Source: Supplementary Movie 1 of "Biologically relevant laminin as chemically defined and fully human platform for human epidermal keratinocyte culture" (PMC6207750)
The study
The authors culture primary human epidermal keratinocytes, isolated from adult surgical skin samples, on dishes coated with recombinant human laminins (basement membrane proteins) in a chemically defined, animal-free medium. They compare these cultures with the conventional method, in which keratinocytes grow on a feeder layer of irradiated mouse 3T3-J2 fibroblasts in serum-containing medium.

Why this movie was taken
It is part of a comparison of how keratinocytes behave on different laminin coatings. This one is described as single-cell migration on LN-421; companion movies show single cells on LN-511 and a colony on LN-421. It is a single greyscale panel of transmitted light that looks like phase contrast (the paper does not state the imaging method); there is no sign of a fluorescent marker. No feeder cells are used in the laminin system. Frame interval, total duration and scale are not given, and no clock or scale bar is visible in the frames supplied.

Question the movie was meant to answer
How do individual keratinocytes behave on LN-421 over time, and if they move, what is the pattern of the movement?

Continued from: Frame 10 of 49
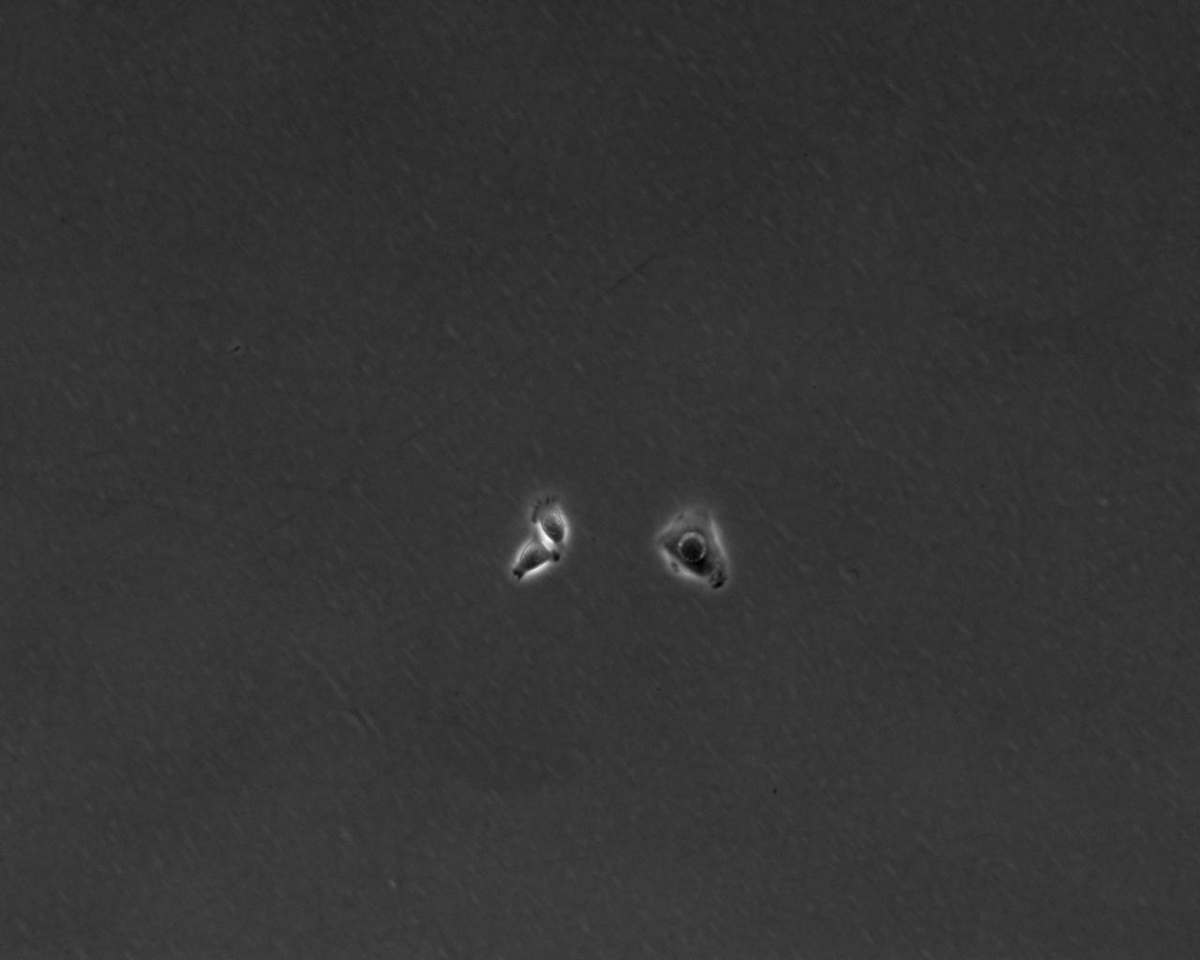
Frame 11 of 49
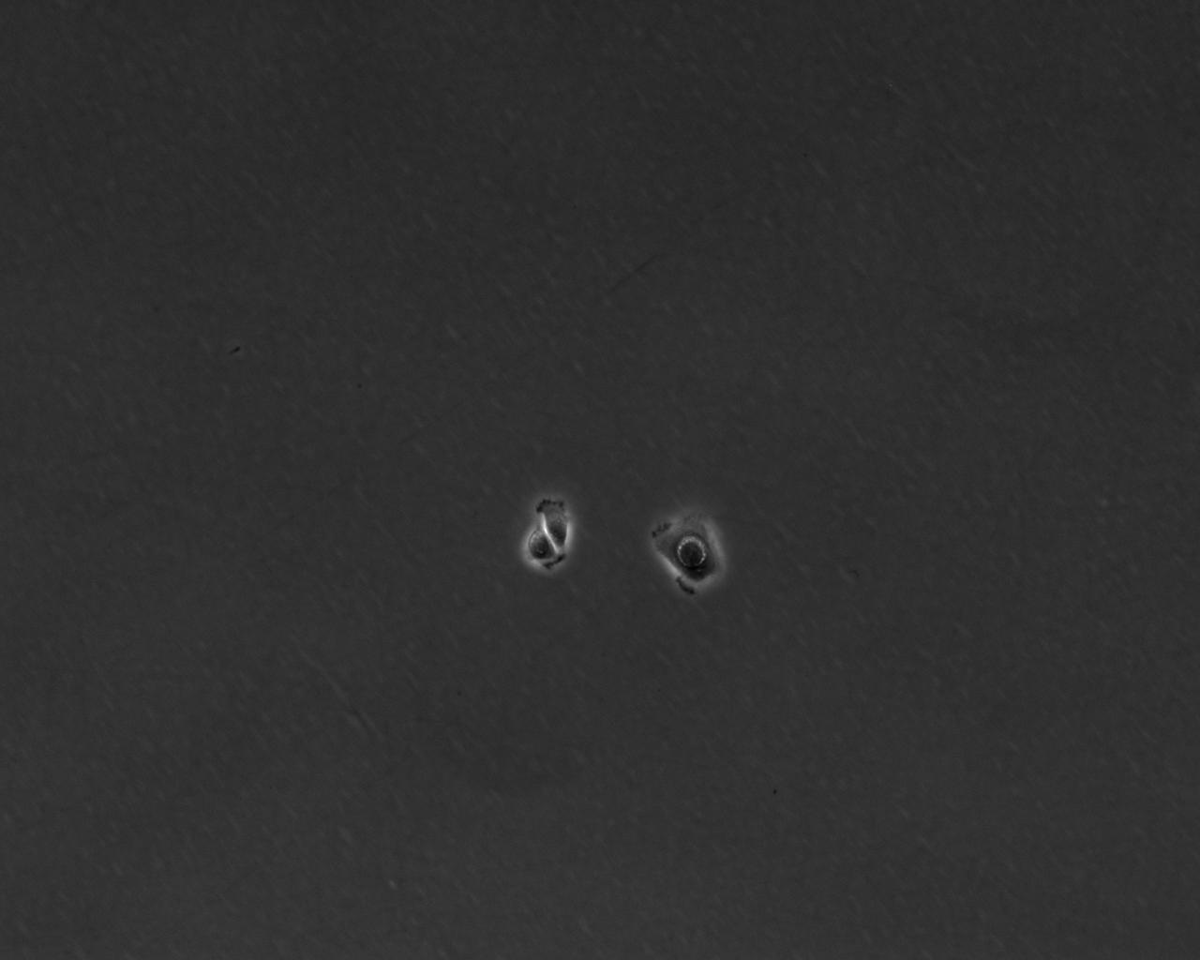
The daughters are reorganising from an end-to-end chain into a compact, side-by-side pair. The spindle-shaped sister withdraws its outer tip, rounds up and draws in against its partner, so their contact becomes a long oblique boundary. Contraction and possibly growing cell-cell adhesion could do this, but junctions are not resolved. The other sister keeps its ragged fan in nearly the same place, its most stable front recently. At the pair's opposite end, a ruffle broadens almost where the dark knob lay, so the knob was more likely a protruding edge than the rear I proposed. Its position beside the contact weakens the case for strict suppression there, though its owner remains uncertain.

The larger keratinocyte swaps its single knob for two separate ruffles, one at the corner facing the daughters and another along an adjacent edge. Its nucleus hardly moves and its lamella broadens, so competing fronts probably divide traction and leave it reshaping rather than travelling.

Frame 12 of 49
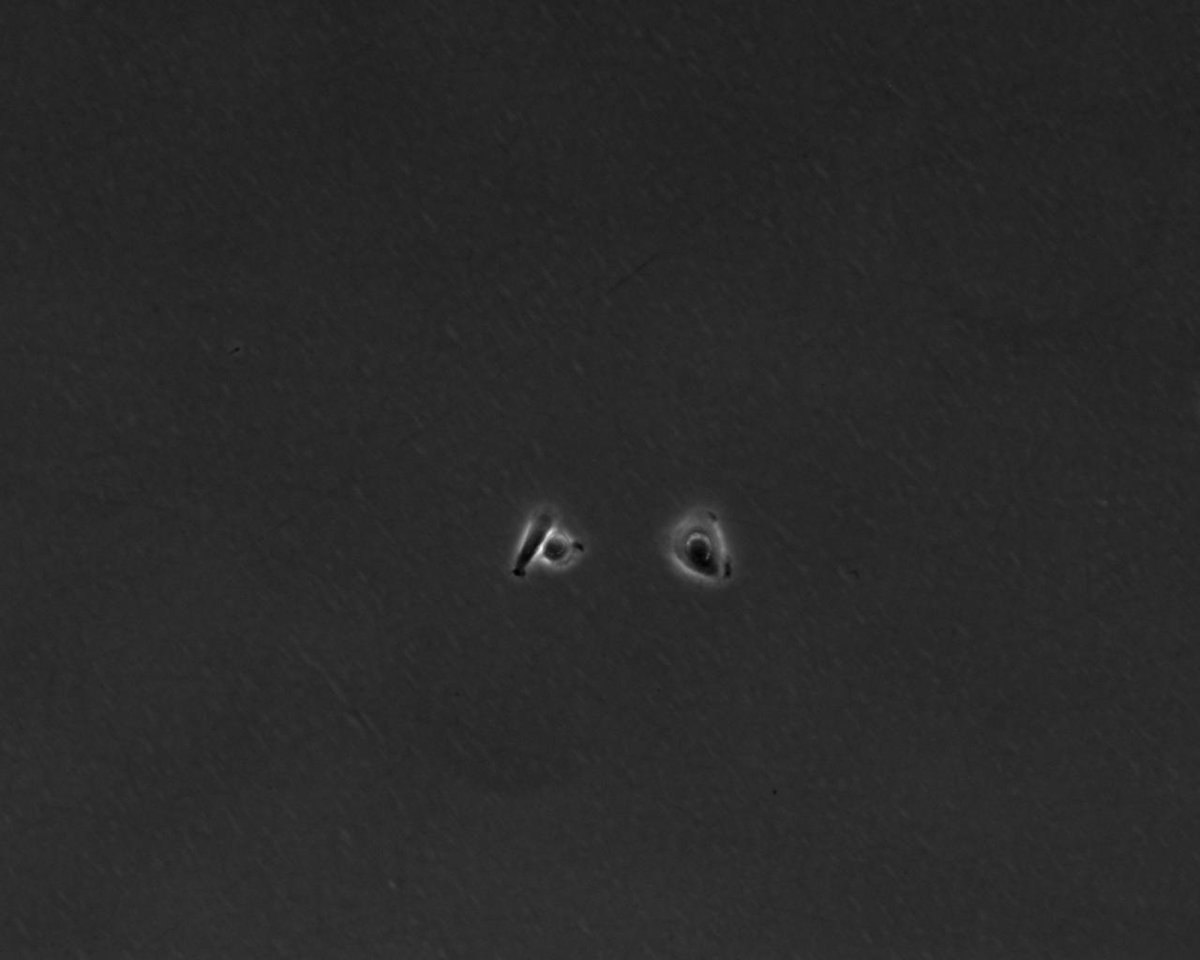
The daughters abandon both broad ruffles and repolarise while staying in contact, so their compact pairing was only a brief arrangement. One sister stretches into a narrow, dark rod with a small knob at one tip; the other is compact, with a short dark protrusion on the side away from the contact, toward the larger cell. Their shared boundary has swung round, although the pair as a whole barely travels. Traction at separate fronts, plus contraction, could rotate joined cells this way, but I cannot tell which sister became the rod. The fan I called the most stable front has gone, so it was not a lasting one.

The larger keratinocyte withdraws both ruffles and forms two smaller ones along the flank facing away from the daughters, leaving a smooth, rounded edge toward them. Its nucleus moves only slightly in that direction. Protrusion is now biased to one side, which could favour travel, but past reversals caution against calling it a settled front.

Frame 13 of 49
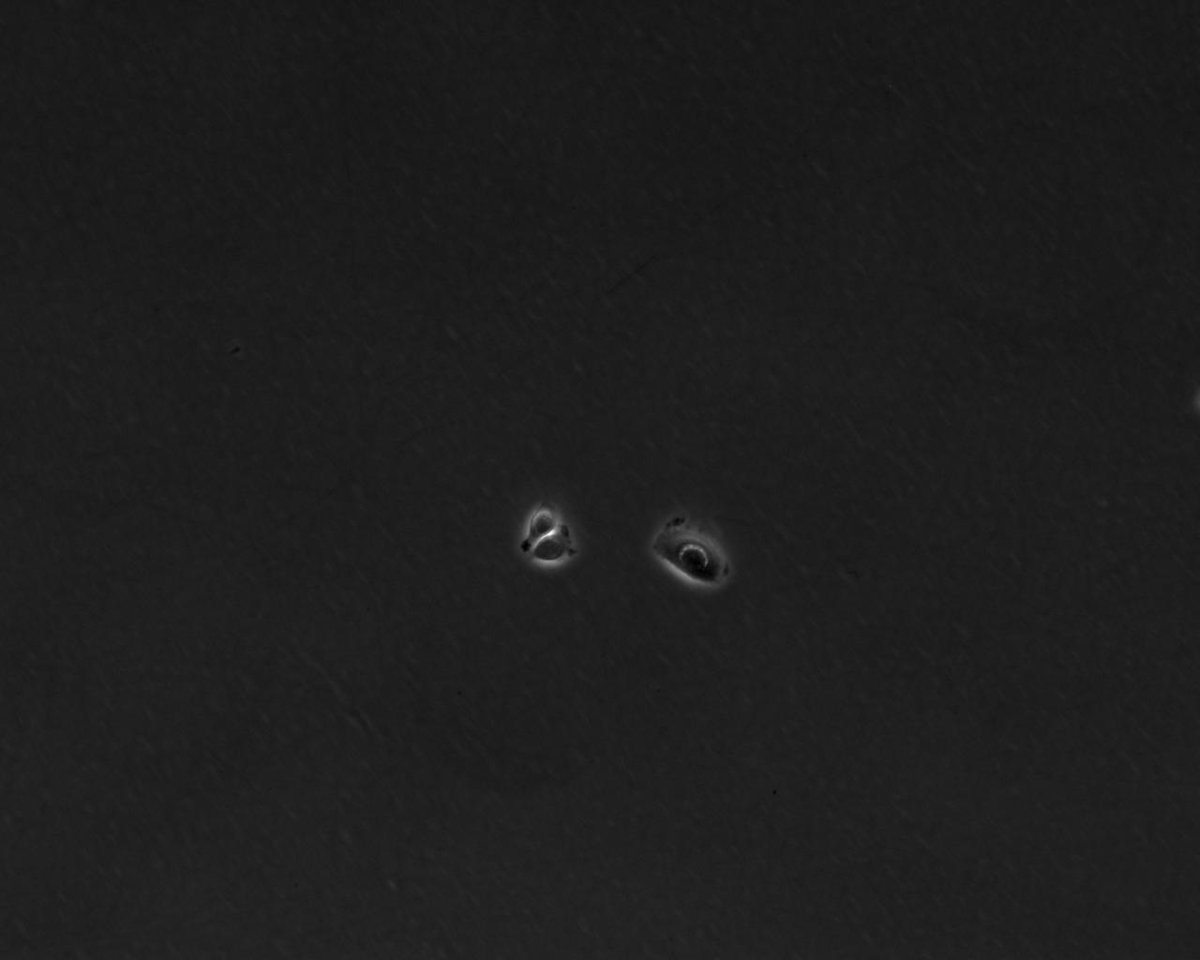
The daughters draw into a more compact pair as the narrow rod shortens and rounds, and the two now press together along a curved boundary. The rod most likely became the smaller upper cell and its partner the broader oval, but an exchange of places is possible. Contraction and loss of grip at the rod's tip would explain the shortening; the bright boundary is largely phase halo between thick cells, so it does not show mature junctions. Dark, probably actin-rich protrusions now sit close to both ends of the contact, further weakening my idea that protrusion is suppressed there. The pair again reshapes without appreciable travel.

The larger keratinocyte stretches obliquely, extending its lamella toward the daughters' side and raising a new ruffle at that end, while a small ruffle remains at the opposite end. Its nucleus shifts only slightly. The one-sided bias away from the daughters therefore did not last, and opposing fronts probably again limit net movement.

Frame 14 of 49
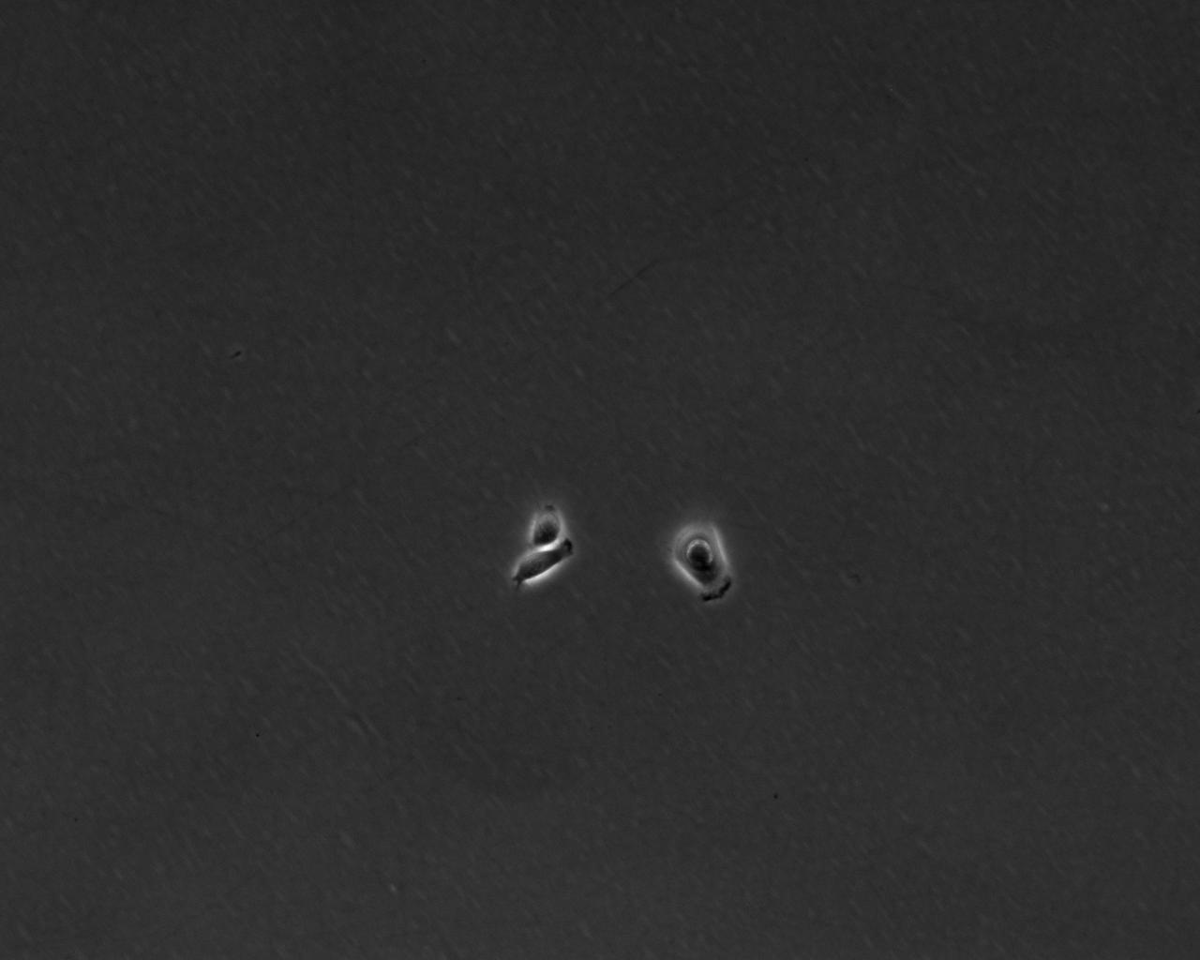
Competition between fronts has, for now, given way to a single one in the larger keratinocyte. Its ruffle on the daughters' side disappears and the lamella there draws in, while at the opposite end a broad, dark, ragged crescent forms close to the small ruffle seen before. That site probably captured most of the actin assembly as the rival edge contracted. The nucleus has barely moved, so this is polarisation without travel yet, and earlier fronts at this stage were lost.

The daughters loosen their compact pairing but still touch. The broad oval stretches into a spindle, with a blunt dark knob almost where protrusions already lay beside the contact, and a fine taper at the other end. The knob clearly belongs to this sister and may be its front, though its body has not advanced that way. Its partner darkens, probably spreading or thinning, and shows a small protrusion at its outer end. Protrusion therefore occurs both beside and away from the contact.

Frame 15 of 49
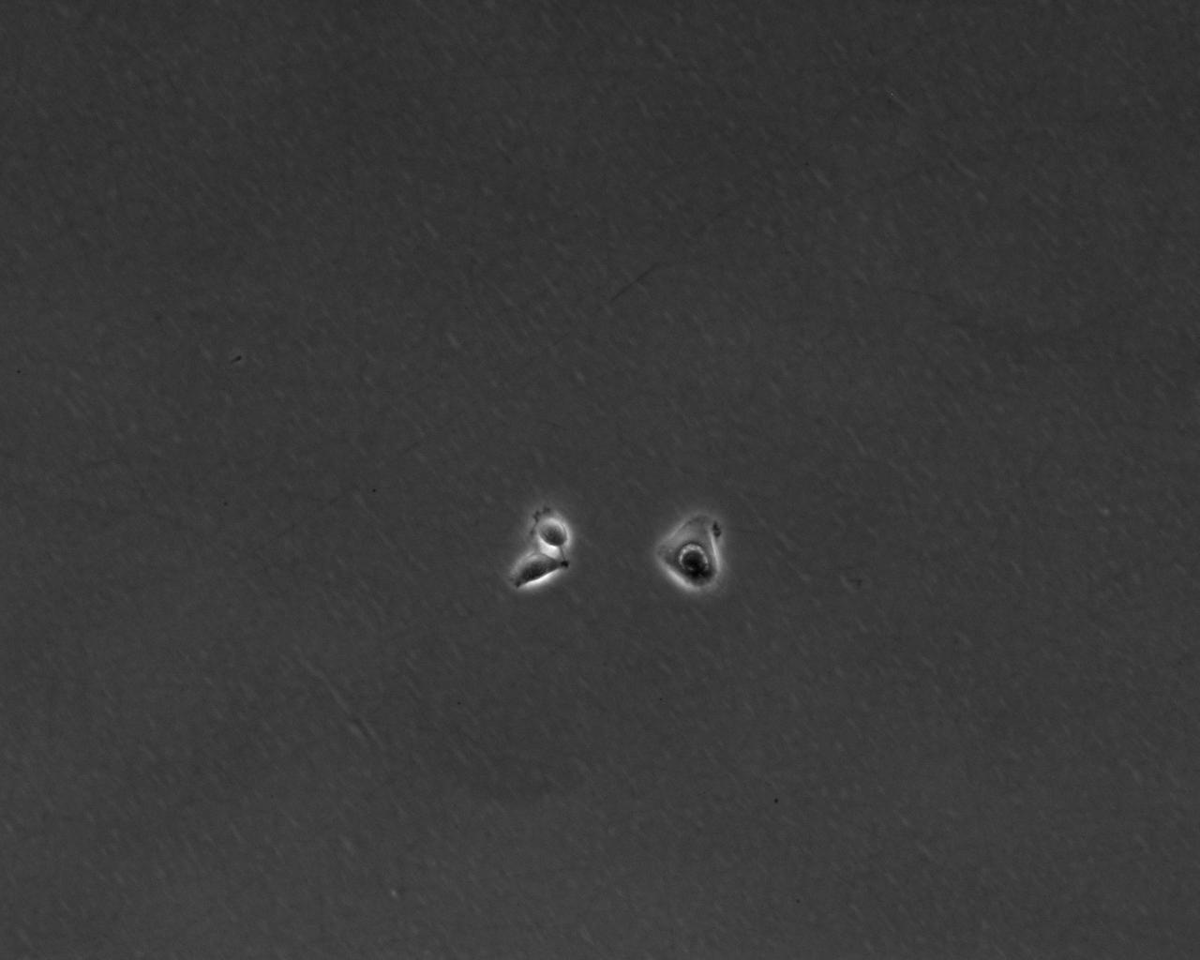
The larger keratinocyte has lost the single front it seemed to have chosen. The dark crescent is gone and that end is now smooth and rounded, while a broad, thin lamella fans out on the opposite side, with one small ruffle at its corner. The nucleus hardly moves, leaving it at the rounded end behind the lamella. Actin assembly has probably switched sides as the old edge contracted. The layout now resembles a crawling keratinocyte with its nucleus at the rear, but it arose by redistributing cytoplasm, not by travel.

The daughters' bodies draw slightly apart without separating. One rounds up and brightens, yet sprouts several small ragged protrusions on its outer side, so it is probing while less spread. The spindle-shaped sister's blunt knob shrinks to a small tip, which weakens my suggestion that it was a front. A fine strand now runs from that tip to the rounded sister; it may be a retraction fibre, a stretched contact or a remnant of the division bridge.

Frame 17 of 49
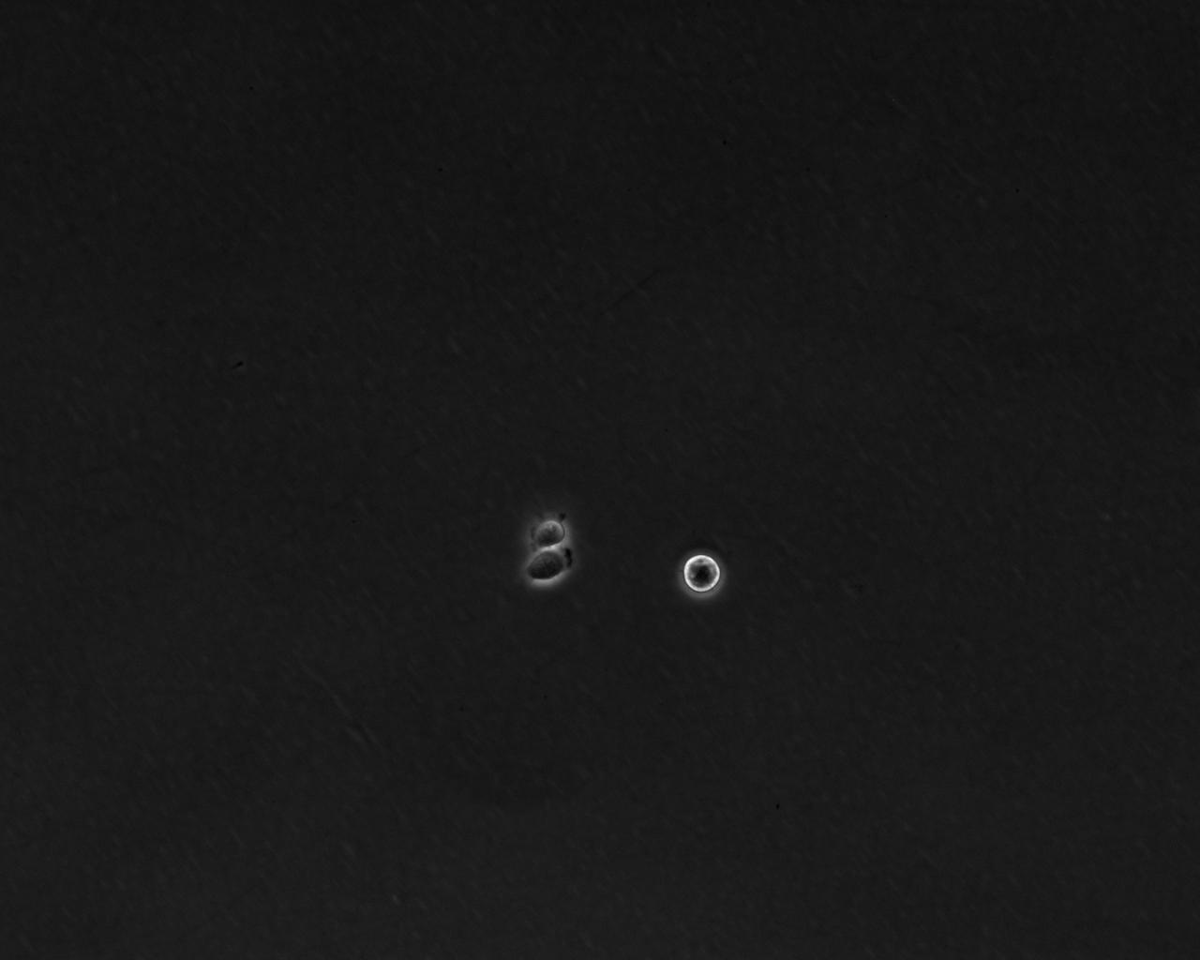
The larger keratinocyte has rounded up, most likely to enter mitosis. It first switches its small ruffle to a pointed tip facing the daughters, then within one frame interval withdraws the whole lamella and becomes a smooth, bright-rimmed sphere almost where its nucleus lay. The granule ring around the nucleus is no longer distinct. The first cell took on a similar shape before cleaving, which favours cortical stiffening and loosened integrin adhesion at mitotic entry. No chromosome plate or furrow is visible, so detachment or early death remains possible. Its ruffling has stopped, and with it the contest between fronts.

The daughters close the gap between their bodies and press together again, so the earlier spacing was not separation. The spindle-shaped sister broadens into an oval, and its shrunken tip regrows into a dark ruffle beside the contact, restoring the case for a recurring protrusive site there. The other sister first loses the protrusions at its outer end, leaving a smooth rim there, then puts out a single small knob, so its outer front is rebuilt rather than kept. Part of the daughters' apparent dimming follows the darker image overall.

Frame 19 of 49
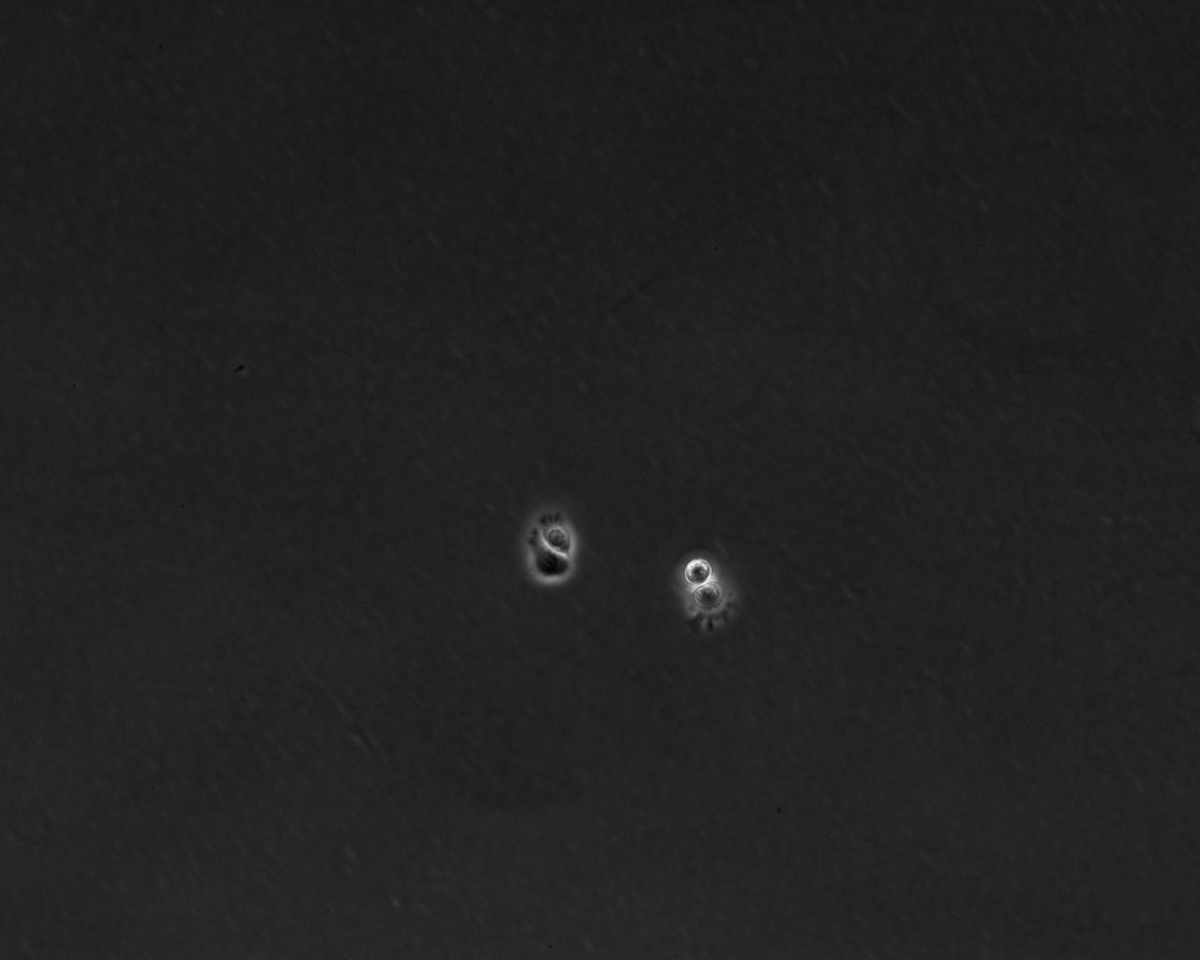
The larger keratinocyte has divided, confirming that its rounding was mitotic entry and ruling out detachment or early death. It stays a bright-rimmed, slightly oval sphere, then within one frame interval becomes two touching daughters of similar size, so the furrow itself was not captured. They regain grip unequally: one is still a phase-bright sphere, while its sister is flatter and has spread a ragged, probably actin-rich fan away from the contact. The first division also left unevenly spreading sisters, so both cells can proliferate and re-adhere on LN-421 without feeders.

The older pair makes a brief excursion. One sister stretches toward the dividing cell behind a forked ruffle, bending the pair into an L, then that front is lost and the two fold back together along a curved boundary. Small protrusions now fringe the opposite end and one flank. The pair ends almost where it began, again showing active protrusion with little persistence.

